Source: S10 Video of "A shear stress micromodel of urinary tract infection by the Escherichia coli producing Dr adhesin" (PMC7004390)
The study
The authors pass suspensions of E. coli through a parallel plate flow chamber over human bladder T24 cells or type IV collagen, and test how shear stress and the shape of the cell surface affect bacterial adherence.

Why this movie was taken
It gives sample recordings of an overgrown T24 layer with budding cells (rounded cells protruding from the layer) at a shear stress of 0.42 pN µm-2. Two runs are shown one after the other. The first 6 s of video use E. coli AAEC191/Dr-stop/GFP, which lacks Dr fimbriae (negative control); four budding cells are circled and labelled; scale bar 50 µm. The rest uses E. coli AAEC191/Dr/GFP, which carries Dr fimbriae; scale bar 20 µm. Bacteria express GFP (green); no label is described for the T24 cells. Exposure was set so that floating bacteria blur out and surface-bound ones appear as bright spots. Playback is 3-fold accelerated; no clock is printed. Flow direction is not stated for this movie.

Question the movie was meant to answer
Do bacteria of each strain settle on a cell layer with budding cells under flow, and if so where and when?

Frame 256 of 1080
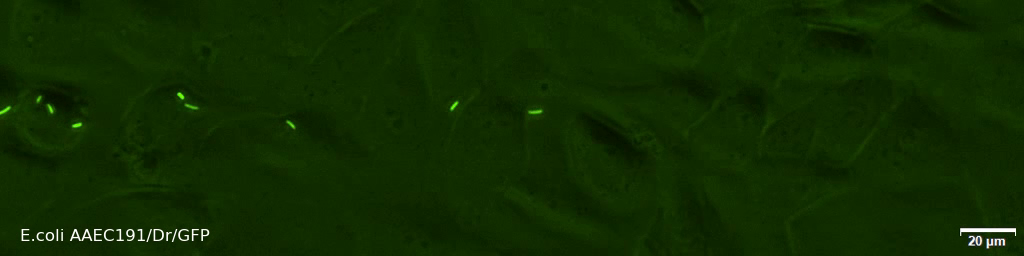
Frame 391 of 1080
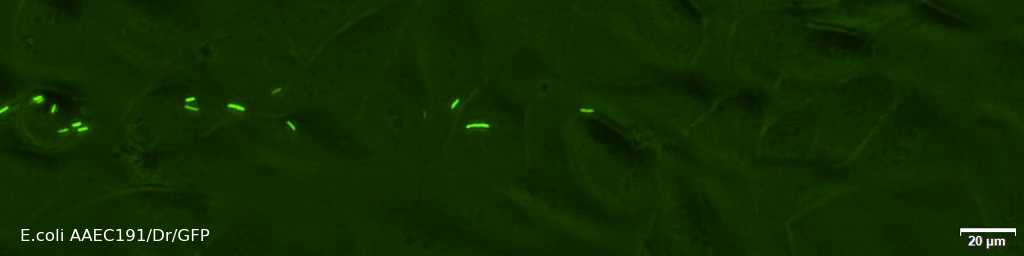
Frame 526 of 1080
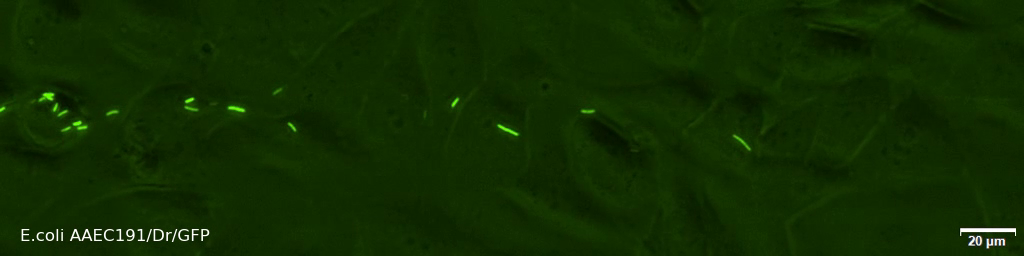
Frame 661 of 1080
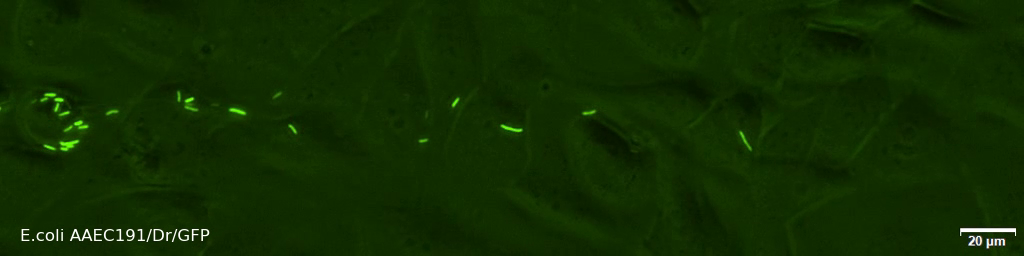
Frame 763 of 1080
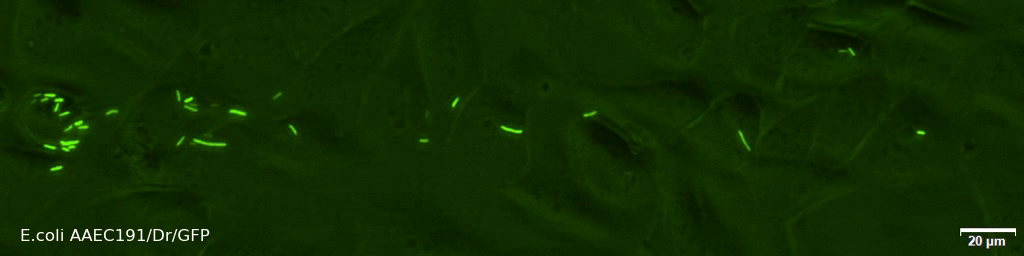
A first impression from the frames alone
Rods on one side of the bulge turn in one sense, and a rod on the other side turns in the opposite sense. Seen: two neighbouring rods on the upper surface both rotate clockwise, as viewed, between frames 216 and 339. One goes from nearly along the flow to nearly across it (about 100°), the other from across toward oblique (about 70°). A later arrival on the same part also appears to turn clockwise between frames 985 and 1047 while shifting downstream, though a second rod there makes its identity less certain. On the opposite side, the upstream member of the flank trio slowly turns the other way, by about 30° between frames 370 and 708, creeping about 2 µm. Established: fluid beside an obstacle speeds up with distance from it, so in-plane fluid rotation has opposite signs on its two sides. Inference: with flow as the notes infer, the predicted senses match these turns. This would make pivoting bacteria local reporters of flow around the bulge, and explain why one rod turned out of alignment with the flow, which simple trailing drag does not. The sample is only three or four rods.

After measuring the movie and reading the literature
Bacteria held by one end swing round in flow
Four bacteria on one bulging bladder cell, and four more beside it, stuck first by their downstream end and were swung round by the flow; whether the bulge itself decides which way they turn is not settled.

Dr-fimbriated E. coli carried over bladder cells land on a rounded cell that bulges into the flow. The first reader saw rods on one side turn clockwise and one on the other side turn counter-clockwise, and proposed that they report fluid rotation beside the obstacle. The cause could not be tested directly: there is no flow reversal and no second well-resolved bulge.

The turning is seen. All four reported rods turn in the stated sense: three upper rods by about 133°, 100° and 150° clockwise, the lower one by only 21-25° while sliding. Neighbours stay still. Three turns were missed: a rod just below the midline swings about 140° counter-clockwise, a crowded upper rod goes clockwise, and a small rod about 2 µm on the upper side goes counter-clockwise, against the rule. Other bulge rods waver or do not turn.

The mechanism looks different from the one proposed. In 4 of 4 clean flips on the bulge the downstream pole hardly moves while the upstream pole sweeps round. A rod held by its downstream end is a weathervane facing the wrong way, so it flips; one that stopped across the flow perhaps gained a second hold (inference). The same flip occurs in four rods off the bulge, and in nine clean cases in S11, five clockwise and four counter-clockwise. The bulge is therefore not needed. Two rods landing at almost the same off-bulge spot turned opposite ways.

The sense usually follows the slight starting tilt: 8 of 8 clean flips here, though some tilts are within error, and 7 of 9 in S11. Across all 21 automatic S11 tracks, many crowded, it is only 13.

The bulge might bias the sense. A Stokes-flow calculation over a hemisphere predicts opposite senses on the two halves for end-held rods on the windward side and top, agreeing with 4 of 4 clean flips; centre-held rods would turn the wrong way in 3 of 4. But tilt and side are confounded, four flips give p=0.25, and off-bulge flips match side in 2 of 4.

The paper's Fig 5, Fig 6 and S5 Fig show displacement, end states and capture, not turning. Flipping about an anchoring point in flow is already described for piliated bacteria (PMC6787227). What is left is a new setting for a known movement, and an unproven side bias on one cell. Many bulges, windward versus lee, then flow reversal, would decide it.

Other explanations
1. First reader's reading, in-plane fluid rotation beside the bulge as main cause: about 15%. For: the model gives the reader's sense on each side for a centre-pinned rod lying along the flow. Against: the pivots are at a pole; at measured starting angles a centre-pinned rod is predicted to turn the wrong way in 3 of 4 (A, C, E; B is right); full flips occur off the bulge.
2. Side pattern is chance (about 60%, against the bulge bias). For: Fisher p≈0.14 on 4/1 versus 0/2, p=0.25 on the four clean flips; neighbouring off-bulge rods turn oppositely. Against: model agreement in 4 of 4.
3. D is passive trailing, not a flip: about 70%. It slides and ends near 34°, as converging lee flow would give; inferred, untested.
4. Active bacterial movement: <3%. Swings end downstream or stall; inferred.
5. Drift, focus or tracking artefact: <2% for the montage-checked turns (neighbours still). Many automatic tracks did contain merging and are not relied on.

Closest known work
Nearest: PMC6787227 (opened), which says flow aligns rods while anchored at tethering points and drag makes them "flip around the anchoring point". Same: the flip itself. Differs: type IV pili and twitching, flat or grooved surfaces. Left as new: seeing it in Dr-fimbriated E. coli on host cells, plus an unproven side bias on a bulge.
PMC7275075 (opened): bacteria near pillars and corrugations rotate with the local flow. Differs: swimmers, not bound rods.
PMC5856753 (opened): E. coli adhesion stronger at the old pole. Differs: growth, no flow-driven turning.
PMC6274349 (opened): bound E. coli filaments align with flow. Differs: no flips or bulge.
PMC12393216 (opened): single-pole anchoring with active rheotaxis. Differs: active motility.
PMC7004390 (opened): source paper. The literature search was limited to ten open-access queries at most.

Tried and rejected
Drift or splicing (neighbours still). Vorticity on centre-pinned rods (wrong in 3 of 4 at measured angles). A strict side rule (G against; off-bulge 2 of 4). Short-way rule as a universal law: 13 of 21 automatic S11 tracks only; 7 of 9 clean by eye. My first report quoted only 11 of 11 from that list and "eight in each sense", before the eye check; about half of the automatic tracks proved crowded, blurred or merged. Automatic list in the main movie also contains merging and gives a false counter-clockwise turn for the rod at (35,99). S9 too coarse; S11 static budding cells too blurred. One fit, at (146,138), jumped between objects and is discarded. First S11 script failed.

